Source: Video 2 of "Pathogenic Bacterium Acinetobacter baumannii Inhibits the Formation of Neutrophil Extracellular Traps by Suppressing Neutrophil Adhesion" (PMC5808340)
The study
The authors culture neutrophils from the blood of healthy volunteers with A. baumannii and with PMA, a chemical stimulus used to induce neutrophil extracellular traps (NETs, DNA released from the cell), and follow DNA release, cell survival and adhesion.

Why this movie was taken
It follows over time neutrophils given 200 nM PMA together with live A. baumannii (50 bacteria per neutrophil); a companion movie has PMA without bacteria. Neutrophils are labelled red with PKH26. Green is SYTOX green, a DNA dye that does not cross intact membranes, used to show extracellular DNA. The bacteria were not given a label of their own. Single panel, confocal, glass-bottom dish at 37°C. The caption gives one image per minute over 0–5 h; the file has 267 frames, so the exact time span is unsure. No clock or scale bar is visible in the frames supplied. The file was matched to the caption by number only.

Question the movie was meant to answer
Does the SYTOX green signal change over time in PMA-stimulated neutrophils cultured with A. baumannii, and if so when, where and in what form?

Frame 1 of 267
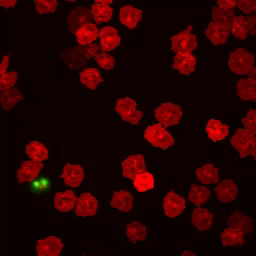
These human neutrophils are short-lived killer cells that engulf microbes, discharge granules or, as a last resort, expel their own chromatin as NETs. In other work, PMA bypasses surface receptors and switches on protein kinase C, which drives NADPH oxidase. The resulting oxidants help free elastase and myeloperoxidase from granules, the lobed nucleus decondenses, and after roughly two to four hours the membrane ruptures and DNA spills out. The experiment asks whether live A. baumannii, at 50 per neutrophil, alters that programme. SYTOX green reports DNA only once a membrane is breached, so it marks dead cells as well as NETs, and could stain dead bacteria; live bacteria are unlabelled and cannot be seen here.

At the start, nearly all the neutrophils exclude SYTOX, so their membranes are intact. PKH26 fills them with punctate, often central brightness, probably internalised membrane, around darker areas that are likely nuclear lobes. Their ruffled margins and occasional short protrusions suggest cells that are settling or already activated, singly or in small clusters. One cell is already permeable: its SYTOX signal forms compact, paired spots, as expected of a still-lobed, condensed nucleus. That looks like early death, perhaps from handling, rather than a NET.

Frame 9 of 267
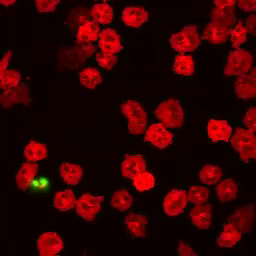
The neutrophils are alive and responding, with their cytoskeleton reacting well before any DNA is released. Over roughly eight minutes, if the one-per-minute caption holds, several cells flatten, broaden or push out blunt protrusions while staying almost in place, so this is spreading and ruffling more than migration. In other work, PMA makes F-actin more prominent during the first half hour (PMC6138659), so protein kinase C is a likely driver. Neutrophils in the companion movie with PMA alone do not broaden comparably at this stage, so contact with bacteria probably contributes.

Small, sharply bounded dark spots also become clearer in the PKH26-labelled cytoplasm, often two to four per cell. That number and grouping fit the lobes of a nucleus that takes up no membrane dye. Similar spots occur without bacteria in the companion movie, so phagosomes are not needed to explain them, although small vacuoles or unlabelled bacteria could hide among them. PKH26 brightens in nearly all cells together, which suggests focus or settling rather than new membrane.

No further cell admits SYTOX. The dead cell keeps its compact two-lobed nucleus without spreading, which supports early death rather than NET release.

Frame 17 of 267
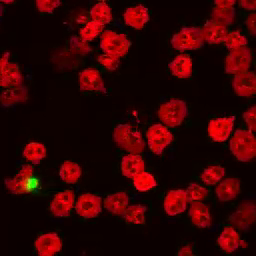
One neutrophil now breaks from spreading in place and crawls, which shows that its actin and adhesion machinery still works. This cell, near the centre, pushes out a broad, thin front while its PKH26-rich rear narrows over several frames. By the end, the rear is a beaded thread with a bright tip, probably a retraction fibre: membrane still stuck to the glass as the body pulls away, consistent with strong integrin adhesion. Another cell draws out a pointed corner, but most only ruffle or shift slightly.

The dead cell also changes, abruptly. Its two SYTOX-stained lobes become one compact spot, displaced between one frame and the next toward the adjoining live neutrophil, just as that cell spreads away from it. The neighbour is probably tugging or starting to engulf the corpse, turning it so that the lobes overlap; lobe fusion is also possible. No DNA strand can be made out behind it. No other neutrophil has admitted SYTOX, so no NET wave has begun.

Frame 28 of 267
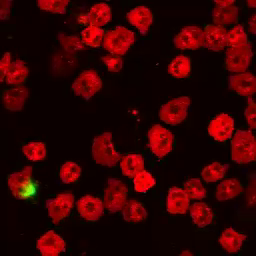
The neutrophils remain in the motile, intact-membrane phase, and none besides the original dead cell admits SYTOX. Paired dark areas persist in several cells, so their nuclei are probably still lobed, as expected about half an hour into PMA stimulation.

The crawling cell keeps its broad front but hollows at the rear, where PKH26-bright membrane gathers. Its retraction fibre fades in the middle while the beaded tip stays put, so the cell has probably shed that membrane onto the glass. Nearby cells extend blunt lobes or points with little net travel, indicating continued actin remodelling.

The dead cell's SYTOX signal broadens early, then overlaps more with its neighbour's PKH26 as that cell rounds up against it. This could be partial engulfment or softening chromatin being pulled about; overlap alone cannot prove uptake. The signal remains cell-sized, not a spreading NET.

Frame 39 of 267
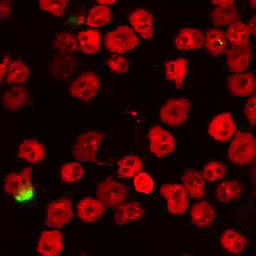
The neutrophils are still crawling and spreading with intact membranes, but SYTOX now marks something new. In one cell of a crowded cluster, a thin, short speck appears about two-thirds of the way through and persists, while the rest of that cell stays SYTOX-negative. It is much smaller than a nucleus, so it is probably not this neutrophil dying. A damaged bacterium on the surface, or engulfed after staining, would fit, as would a DNA scrap. A faint haze beside a small PKH26-labelled fragment appears only at the end and could be DNA or a dying cell out of focus.

The crawling cell keeps its broad front and moves away from a neighbour it had touched. Its trailing corner thins over a few frames into a new retraction fibre, so rear adhesions again release more slowly than the front advances.

The original corpse's SYTOX signal brightens, then flattens against its neighbour's edge. It overlaps that cell less than before, which weakens my engulfment reading; no NET spreads from it.

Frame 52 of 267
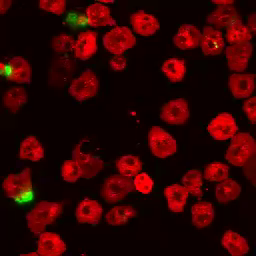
Individual neutrophils, or their remains, are becoming permeable one at a time while most of the population stays intact. At the edge of the field, a compact SYTOX signal appears within about two frames, wedged between two PKH26-labelled bodies. This is probably sudden membrane failure exposing condensed chromatin, though a dead cell carried into view would look similar. The haze beside the PKH26 fragment brightens to a small spot by frame 41, then roughly doubles its area by frame 52 as two lobes, one overlapping the fragment and one lying outside it. The fragment is probably the shrunken core of a faint neutrophil that withdrew beforehand, so this DNA may be decondensing as it leaves a dead cell. No strands form, so it is only a candidate for early NET-like release.

The crawling neutrophil repolarises: its lower corner swells into a new thin front that meets a smaller neighbour, while its former body narrows into a curved tail. Actin assembly has probably shifted there faster than the old adhesions release. Another neutrophil near the original corpse also polarises, with a broad front and PKH26-rich rear.

The SYTOX speck in the clustered cell persists, now resembling paired dots, without nuclear staining; a damaged bacterium remains plausible.

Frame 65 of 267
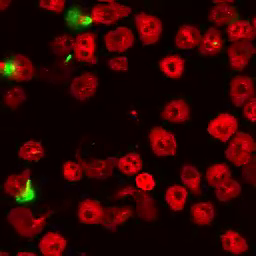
Most neutrophils still have intact membranes and change shape almost in place, while chromatin in the few dead cells loosens or is pulled. The uppermost dead cell's DNA grows by about half in area between frames 52 and 65, mostly outside its compact PKH26-labelled core, as decondensing chromatin escaping a dead cell would. The edge corpse's signal also broadens and its total rises late, so it too is probably loosening. The original corpse stays compact until frame 64, when a narrow SYTOX spike projects from it along its neighbour. This could be a DNA strand drawn out by that cell, but it must persist to count as early NET-like release.

A separate short, rod-shaped SYTOX object appears beside a faint neutrophil early on, then brightens and persists. Without nuclear staining in that cell, a dead bacterium or small DNA strand is likelier than neutrophil death. The speck in the clustered cell dims.

Two neutrophils polarise strongly: one spreads a broad front ahead of a PKH26-rich tail, and another slips past its small bright neighbour, trailing a curved tail. The earlier crawler extends a thin process to the adjacent cell, so actin-driven motility persists in a minority about an hour in.

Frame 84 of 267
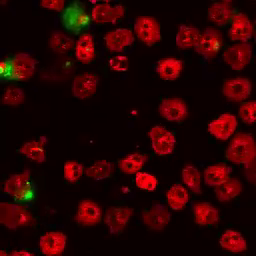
Most neutrophils keep intact membranes and stay where they are, and the few that had been crawling now stop. The cell that slipped past its bright neighbour rounds up, while its curved tail thins, breaks and leaves a small PKH26-bright remnant that stays put. The earlier crawler also loses its tail and thin front. PMA probably limits travel: in the companion movies, neutrophils given PMA alone hardly move, whereas those given bacteria alone crawl widely. One small neutrophil hollows into dark compartments with PKH26-bright walls but excludes SYTOX, so it is not yet lysed; the compartments could be vacuoles or a swelling nucleus.

The original corpse's spike persists for about 15 frames, supporting a real DNA strand, then shortens and breaks into spots while the main mass stays compact against its neighbour. Tugging, digestion or uptake could explain this, but expanding NET release does not. The uppermost dead cell instead enlarges into a broad, rounded SYTOX cloud wider than its PKH26-labelled core, probably decondensed chromatin lying outside the body. The rod-shaped object blurs late, probably by leaving the focal plane. No widespread NET release has begun.

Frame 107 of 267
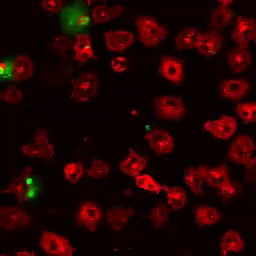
Most neutrophils still hold their membranes closed, and their actin is becoming more active: from about frame 100 several rounded cells become pear-shaped or put out points, and near the end a PKH26-bright cell reaches its neighbour through a thin bridge. Some cells show one rounded dark centre, which may be a nucleus losing its lobes, an early NET step, but PKH26 cannot distinguish it from a vacuole.

The uppermost dead cell's cloud widens by about a fifth while its total signal changes little, so its chromatin is probably still loosening outside the compact core. The original corpse loses about a third of its signal and splits into two bright spots within a haze while its neighbour draws out processes, suggesting mechanical disruption or digestion.

In a small isolated neutrophil, a flickering SYTOX-positive streak sharpens into a rod at the cell edge over about eight frames, then is lost between one frame and the next, without nuclear staining. That is too abrupt for digestion; a dead bacterium being expelled or leaving the focal plane fits best. Another small SYTOX-positive speck drifts past the cells near the end. No NET wave has begun.

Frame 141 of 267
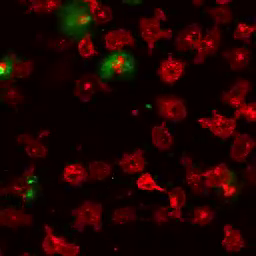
A neutrophil now releases its chromatin as a cloud wider than the cell itself, the strongest NET candidate so far. The small cell with dark compartments and PKH26-bright walls first contracts until the compartments close, still excluding SYTOX. Then, between one frame and the next at about two hours, bright DNA appears to one side of it. Over the next ten frames the DNA surrounds the collapsed PKH26-rich core, and the cloud more than doubles in area by the end. Sudden membrane rupture after decondensation would explain this; necrotic bursting remains possible.

In another group of touching cells, a diffuse SYTOX patch appears just as suddenly beside a PKH26-bright body, then loses half its brightness within about 15 frames, through dispersal, digestion or defocus. It may be a smaller release of the same kind.

Most neutrophils still exclude SYTOX and extend jagged arms. One cell's single dark centre fills with PKH26 puncta, weakening my rounded-nucleus reading there. The original corpse's upper spot opens into a ring, then fades without spreading. Small SYTOX-positive specks shift between cells; similar rods are common in the companion movie with bacteria but no PMA, so dead bacteria are the likeliest source. Release remains sporadic.

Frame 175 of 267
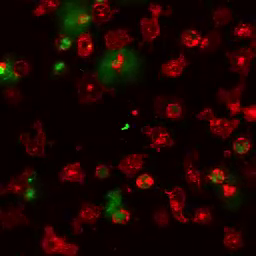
The neutrophils have entered a clustered wave of membrane failure, replacing the earlier isolated deaths. Until the mid-150s most still flex and reach out; by frame 175 at least eight more admit SYTOX. Several follow the same order: they withdraw their arms, shrink into spheres with dark compartments and a PKH26-bright rim, then become SYTOX-positive within roughly five to ten frames. The cell that had bridged to its neighbour detaches, rounds and then fills, and one broadly spread cell collapses late. In PMA-induced NETosis elsewhere, actin disassembly and rounding come before rupture (PMC6138659), and the order here fits that.

In most, SYTOX tends to appear inside the dark compartments, so these probably hold nuclear chromatin rather than empty vacuoles; the cells are permeable but not yet shown to have released NETs. One rounded neutrophil behaves differently: it is unstained at frame 169, and by the next frame DNA lies outside it, stretching into an irregular plume. Only afterwards does its body stain, so the chromatin burst out directly. The earlier cloud around the collapsed core widens and softens while its total signal holds steady, so its DNA is spreading rather than being lost. Bacterial toxicity could contribute to these deaths; this movie alone cannot separate it from PMA.

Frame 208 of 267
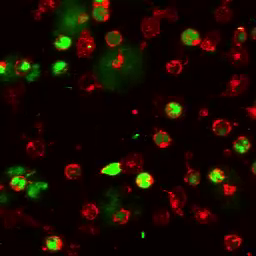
The death wave now takes in much of the population, but most dying neutrophils keep their DNA inside the collapsed body. At least eight more turn SYTOX-positive, usually in the same order: a spread cell withdraws its arms, becomes a sphere with dark compartments, and admits dye roughly 5 to 15 frames later. Membrane failure thus follows loss of the spread shape, and some rounded cells are still waiting or only faintly stained.

Once permeable, these cells brighten over tens of frames, probably as dye keeps entering and loosening chromatin binds more of it. Some stay patchy, suggesting nuclear compartments persist; one fills almost evenly, then is drawn to a point, without a visible cloud.

External DNA also increases. The original corpse's signal doubles within two frames, near frame 178, as its long-standing neighbour rounds up, then unfolds into a lobed mass: the neighbour was probably covering or compressing it. That neighbour becomes permeable and, from about frame 199, a DNA patch lies outside it. A cell beside the edge corpse likewise stains and then shows DNA outside its rim. The earlier broad cloud dims locally, but it widens and its total signal holds, so spreading explains the dimming better than digestion or bleaching. Permeabilisation is now widespread; NET-like release is still the minority outcome.

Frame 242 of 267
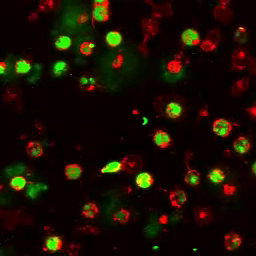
The neutrophils keep dying, by two visibly different routes. One sphere with dark compartments, SYTOX-negative until frame 215, has a DNA cloud wider than itself on one side in the next frame. Over the next ten its PKH26-labelled body shrinks to a compact core. That order suggests chromatin decondensed inside an intact membrane, then burst out at one weak point, the clearest NET-like release so far. Two more follow near frames 232 to 234. One faint cell collapses abruptly to a compact core with a DNA cloud on one side, and later a dimmer lobe on the other. A sphere with a long-lasting SYTOX speck on its rim, perhaps a dead bacterium, gains DNA outside it before its own body stains.

Most others become permeable and keep their DNA. One sphere fills patchily over more than 20 frames, another brightens almost evenly, and a collapsed cell shows two separate spots, probably nuclear lobes that have not yet decondensed.

The older broad cloud loses only about a tenth of its total signal, so most of its DNA remains. Curved SYTOX-positive pieces turn up in different places between cells, probably floating chains of dead bacteria, which are also common in the companion movie without PMA. A few spread neutrophils still exclude dye and change shape, so death remains asynchronous.

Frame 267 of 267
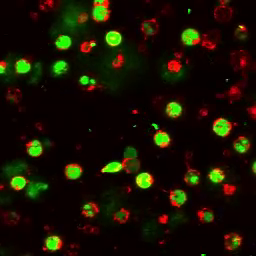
The last spread neutrophils are following the same route to death, and one has just herniated its chromatin. A thin-walled cell beside the teardrop-shaped corpse excludes SYTOX until about frame 259, then fills faintly. Only in the very last frame does a rounded DNA bulge, brighter than the interior, lie outside its PKH26-labelled rim. Swollen chromatin probably pushed through one weak point, as in the earlier ejections, though the movie ends before the bulge could spread into a cloud.

Two other neutrophils withdraw, round up and admit dye within roughly 10 to 20 frames, while several permeable spheres brighten and fill more evenly, probably as their chromatin loosens. In the cell with two spots, one swells into a smooth ball, so that lobe now seems to be decondensing.

Older external clouds dim only slowly, while cell-bound DNA persists. A few neutrophils still exclude SYTOX and move. The movie therefore ends with widespread, asynchronous permeabilisation and DNA outside roughly ten cells, a minority. In the single companion field with PMA alone, DNA clouds begin earlier and cover far more of the field by this time, so the balance here differs from that caused by PMA alone.

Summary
Neutrophils crawl and engulf microbes, but strong activation can make them expel chromatin as NETs. In other work, PMA drives this through protein kinase C and oxidants; chromatin then swells, the cell rounds and its membrane ruptures (PMC6138659). Times here assume one frame per minute.

At the start, all but one visible neutrophil excluded SYTOX. For about 2.5 h most spread, ruffled and reached out nearly in place; only a few crawled, leaving PKH26-labelled membrane on the glass, and a few died singly. From about 40 min one dead cell's DNA grew into a rounded cloud beside its compact core, and at about 2 h another neutrophil burst between one frame and the next into a cloud wider than itself.

From about 2.6 h, deaths came in a wave. Neutrophils withdrew their arms, became spheres with dark compartments and then admitted SYTOX, usually within 5–20 min. SYTOX mostly filled those compartments, so they probably held swollen nuclear chromatin rather than vacuoles. Most cells kept their DNA inside a PKH26-labelled rim and brightened over tens of minutes. By 4.4 h most neutrophils were permeable, about ten had DNA outside the body, and few remained spread or moving.

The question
Yes, SYTOX signal changes greatly: sparse through frame 141, rising in a wave by frame 175, and in most cells by frame 267. It lies mainly inside rounded, shrunken neutrophils. A minority shows DNA outside the body: rounded clouds from about frames 39 and 127, a patch at 115, a plume at 170, the original corpse's DNA re-expanding from 178, pieces beside dying cells from about 191 and 199, ejections at 216 and 232 to 234, and a bulge at 267. Long web-like strands are not evident.

SYTOX marks dead cells as well as NETs, so the answer for NETs is only partial. In the companion field with PMA alone, SYTOX signal reaches half its final rise near frame 137, against about frame 202 here. Dim SYTOX signal outside PKH26-labelled bodies finally covers 37% of that field, against 9% here. In the field with bacteria alone, most neutrophils stay SYTOX-negative and crawl. This fits A. baumannii delaying and reducing PMA-induced DNA release, but there is one field per condition and display settings differ, so it is suggestive rather than proof. The mechanism is not shown.

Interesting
1. Rounding precedes permeability. Neutrophils lose their spread shape minutes before SYTOX enters, while dark compartments that later fill with DNA become prominent. I am confident of the order. Chromatin swelling with loss of the actin cortex, as described for PMA (PMC6138659), is a likely cause. Imaging chromatin with a membrane-permeant dye, plus actin, with and without bacteria, would test it.

2. DNA leaves by two routes. Some neutrophils are unstained in one frame and have DNA outside in the next, before their own body stains; others fill slowly and mostly keep it. The split is clear, its cause a guess. Retained DNA is not special to bacteria: some PMA-alone cells also stay filled, and at least one fills first and ejects later. Here, none of 18 filled spheres I followed had ejected by the end. Citrullinated histone, elastase and lamin staining in longer movies could separate delayed from failed release.

3. External clouds dim mainly by spreading. The broad cloud quadruples its area over about 80 frames while its total signal stays nearly constant, then loses about 15%. Bleaching or nuclease digestion is therefore at most slow. Small SYTOX-positive rods between cells are also common with bacteria alone, so they are probably dead bacteria. Labelled bacteria, nuclease inhibition and z-stacks would test both readings.

